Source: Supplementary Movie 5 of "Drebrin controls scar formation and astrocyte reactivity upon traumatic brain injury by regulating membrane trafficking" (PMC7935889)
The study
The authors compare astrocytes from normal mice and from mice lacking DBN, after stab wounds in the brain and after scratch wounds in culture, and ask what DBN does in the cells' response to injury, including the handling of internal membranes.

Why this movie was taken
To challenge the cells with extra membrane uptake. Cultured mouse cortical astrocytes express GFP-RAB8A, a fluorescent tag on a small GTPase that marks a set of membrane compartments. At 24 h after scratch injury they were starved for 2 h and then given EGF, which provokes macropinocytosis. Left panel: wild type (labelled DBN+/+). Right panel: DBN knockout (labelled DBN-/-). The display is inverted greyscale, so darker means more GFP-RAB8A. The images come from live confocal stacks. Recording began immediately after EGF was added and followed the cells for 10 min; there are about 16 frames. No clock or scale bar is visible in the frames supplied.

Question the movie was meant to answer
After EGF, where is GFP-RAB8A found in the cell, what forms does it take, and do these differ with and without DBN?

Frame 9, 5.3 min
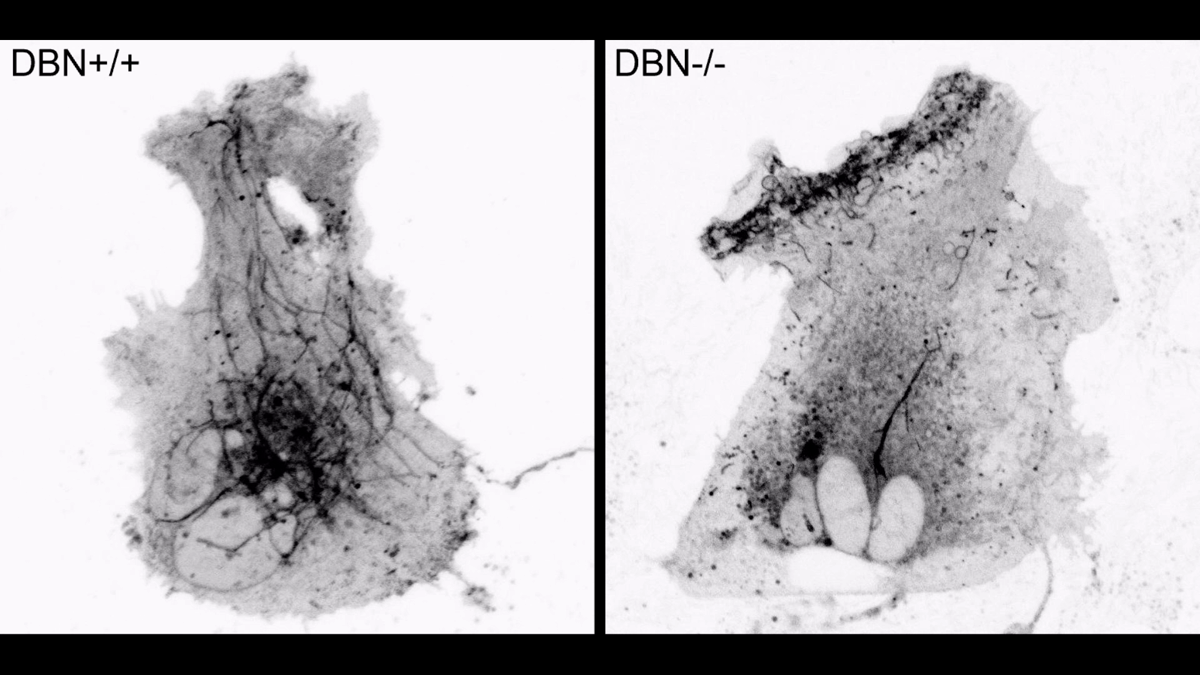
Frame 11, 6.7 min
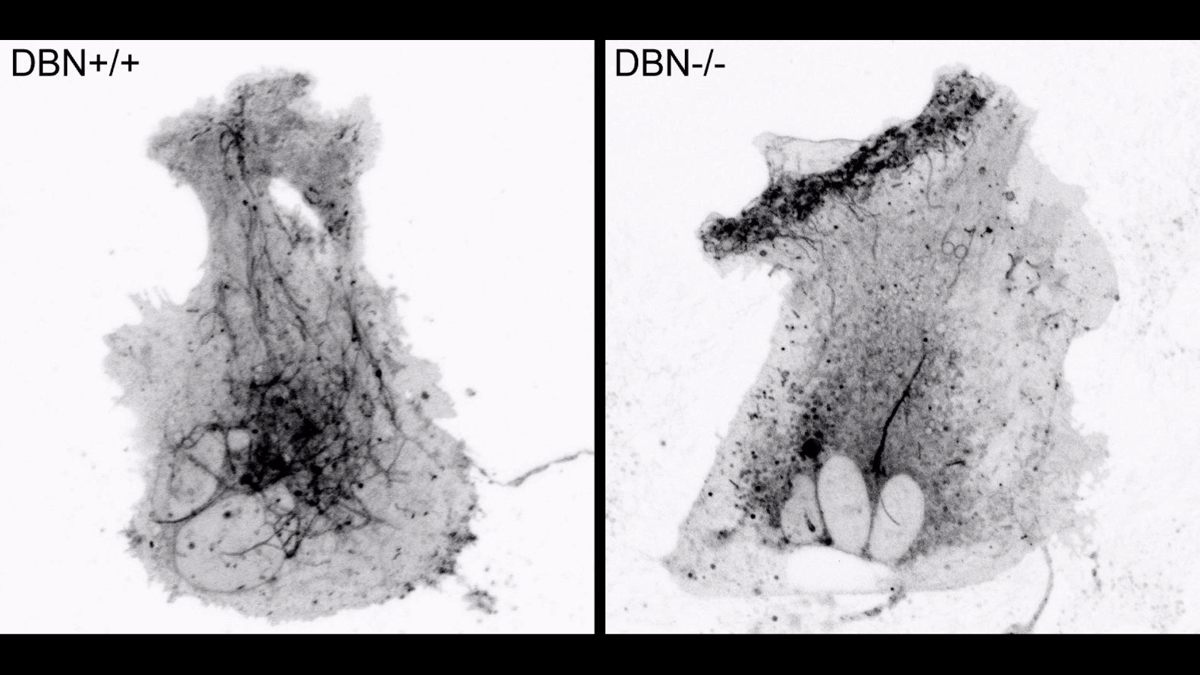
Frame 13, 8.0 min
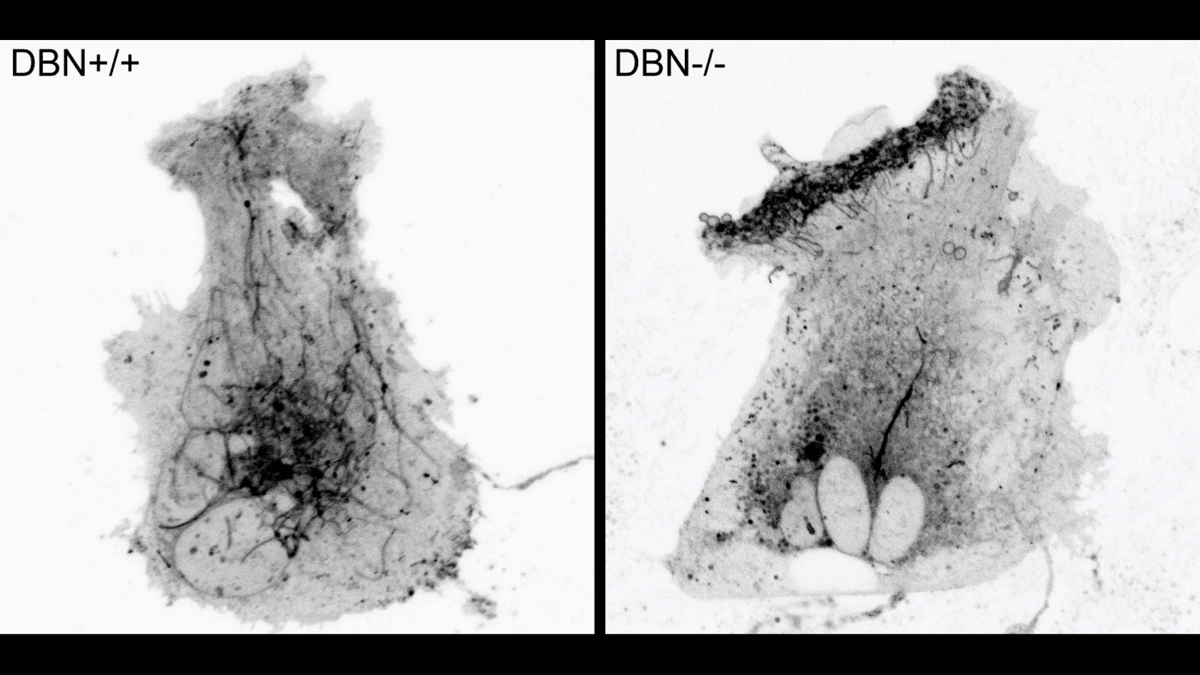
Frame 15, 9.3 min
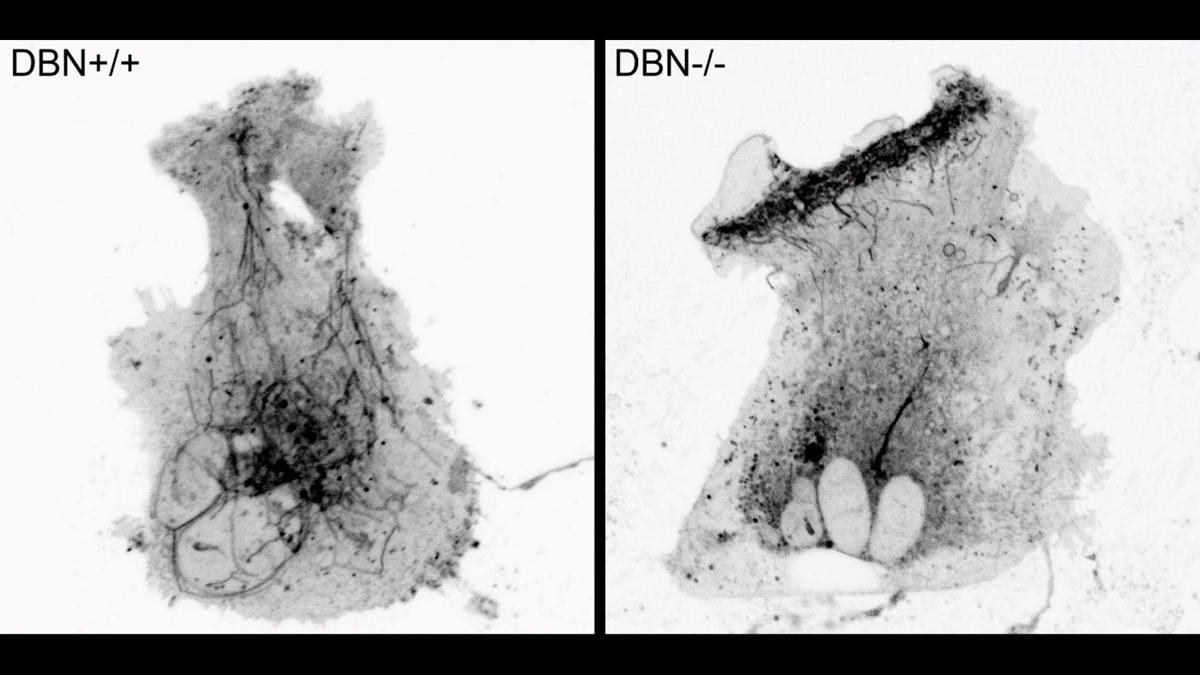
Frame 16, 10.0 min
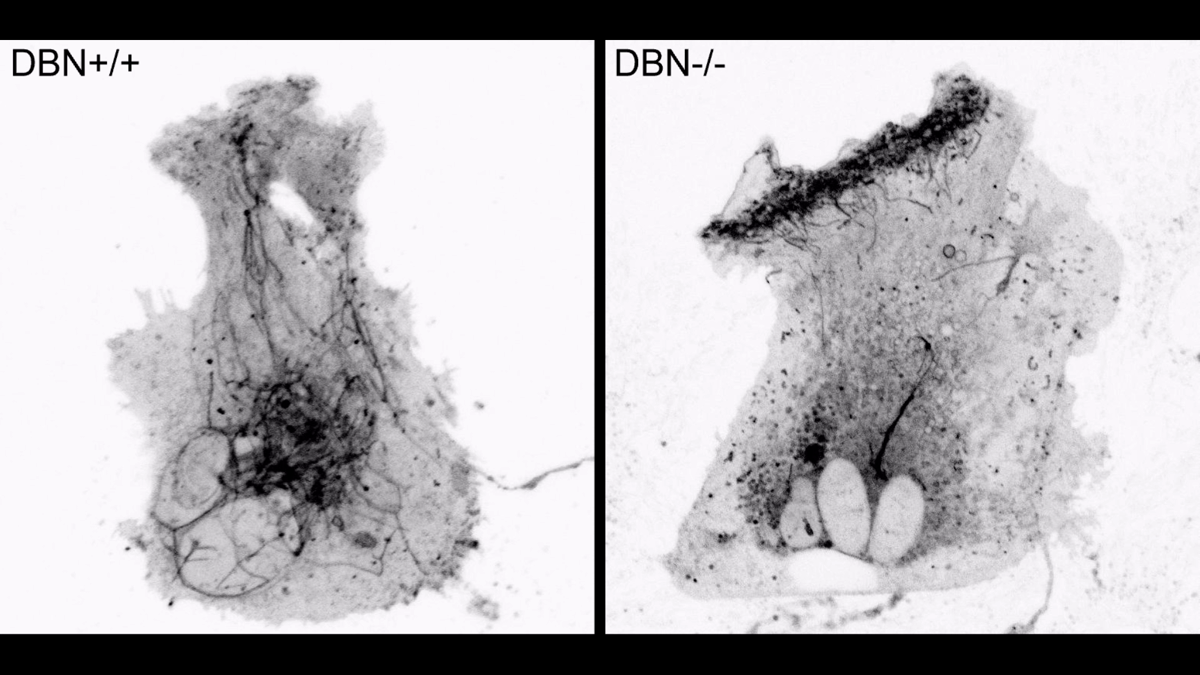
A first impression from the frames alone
Two adjacent vacuole-like rings diverge: one gains RAB8A and contracts while its neighbour fades. Frames: both rings have similar faint rims at 5.3 min. One rim then darkens steadily and its diameter falls slightly, while the touching ring stays faint and is paler after 8.7 min. Inference: neighbouring compartments in the same cytoplasm acquire different identities, as if RAB8A were recruited when one vacuole reached a particular stage. RAB8A passing from one ring to the other is another possibility. A small focus difference could contribute.

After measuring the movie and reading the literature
One of two touching vacuoles gains RAB8A
In one astrocyte lacking drebrin, one of two touching vacuole-like compartments becomes strongly coated with the membrane tag RAB8A while its neighbour does not follow and may lose some at the very end.

One limit comes first: this is one pair in one knockout cell. Signal summed through the stack, which the first reader named as the decisive test, cannot be measured here, and there are no stage markers, no second pair and no wild-type pair.

The cell does contain two touching vacuole-like rings, about 2 µm across by my estimate from the Fig. S7A bar. Both are present in the first frame, so they cannot be assumed to be products of EGF.

One of the two gains RAB8A. The left ring's rim (A) rises from 30±5 to 86±6 grey levels over frames 9-16. It started from a trough: it had been 41±5 in frame 1, so the net gain over the movie is about twofold. The right ring (B) was not similar at frame 9, as the first reader thought, but about twice as dark, and it stayed darker through frame 11. It ends at 37±6. Its final loss is only probable: disc and sector measurements fall, but B also dipped and recovered at frame 12, and its detector score does not fall beyond random sites. The claimed contraction of A is within error.

A's gain is unlikely to be an artefact. Cell brightness is flat, the ring crop is unsaturated, and background explains about 10 of 56 levels. A's rim keeps its width, and its interior rises with it (r = 0.96), as for a coated sphere in projection. Of 4000 random starts in each cell, none rises as much, although only three of those in the knockout followed a lasting ring. B's interior does not follow its rim (r = -0.02), so focus remains open for B.

The mechanism is untested. Two vacuoles exchanging RAB8A on their own schedules is the simplest inference. A RAB8A tubule lies along B in frames 7-11 and a faint strand touches A at frame 11, so tubule delivery is possible. Passing of label from B to A cannot supply most of the gain, because both discs gain signal over frames 10-14 and their sum more than doubles; it is arithmetically possible only in the last two steps.

The paper describes edge cisterns that emerge and rapidly disappear, marked in Movie 6 and Fig. S7A; I found no mention of this pair. Rab8A gain and loss on single vesicles, its recruitment to macropinosomes and transient Rab coats are already in print. What is left is one instance, with no demonstrated link to drebrin.

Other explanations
1. Focus or z-movement (about 0.22). For: stack depth and projection are unknown, the rings shift against each other, and B's radius falls with its signal. Against, for A: constant rim width, and its interior goes from 21 below to 27 above background. Not excluded for B.
2. RAB8A passing from B to A (about 0.05). For: over frames 14-16 B's disc signal falls by 25 and A's rises by 23; the rims are anticorrelated over frames 9-16 (Spearman -0.79, 8 autocorrelated frames, so weak). Against: over frames 10-14 both disc signals rise (A +24, B +16) and their sum goes from 31 to 72, so transfer cannot supply most of A's gain. The side of A facing B looks early in frames 12-14, but that sector overlaps B's rim.
3. Fixed label concentrated by shrinkage (about 0.03). A 5-9% radius loss gives about 20% more label per area at most (calculation).
4. Display scaling, bleaching or falling background (about 0.03). Cell mean is flat; background explains about 10 of 56 levels.
5. A tubule lying on the rim. It explains B's side peak in frames 7-11, not A's uniform late rise.

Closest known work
Nearest opened: PMC7507578 (passages). EGFP-Rab8A is acquired by single vesicles after LLOMe damage and dissociates after 18 min. Same: gain and loss of Rab8A on individual vesicles. Differs: macrophages, lysosome damage, LRRK2-dependent; no neighbour comparison in the passages read. What is left as new: one touching pair in an EGF-treated drebrin-null astrocyte in which one ring gains and the other does not.
PMC7485983 (passages): time-lapse of Rab8A recruited to Shigella-induced macropinosomes, with Exo70 on some Rab8A-positive ones. Differs: infection.
PMC8203412 (passages): Rab8a with Rab10 on premacropinosomes and tubules in RAW264 cells; it cites Wall et al. for Rab8a on macropinosomes and their tubules (not opened).
PMC2726762 (passages): Rab21 transiently on macropinosomes, after Rab5 and before Rab7, absent from those older than about 8 min. Same principle, different Rab.
PMC8325962, PMC11980590, PMC4179697: search openings only.

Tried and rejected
Separate-circle fits locked onto the neighbour's rim in some late frames and were replaced by a joint fit. A ring search at low threshold gave 4354 candidates, mostly texture; the pair were among the few long-lived tracks, so vacuole numbers were not compared between genotypes. An earlier run of that search returned nothing. Sector test for entry of label from B's side: inconclusive because the rims overlap. The detector-score test supports A's rise but not B's fall. Movies 3, 4 and 7 gave no usable pair in the frames viewed. Frame differences show no repeated frame.

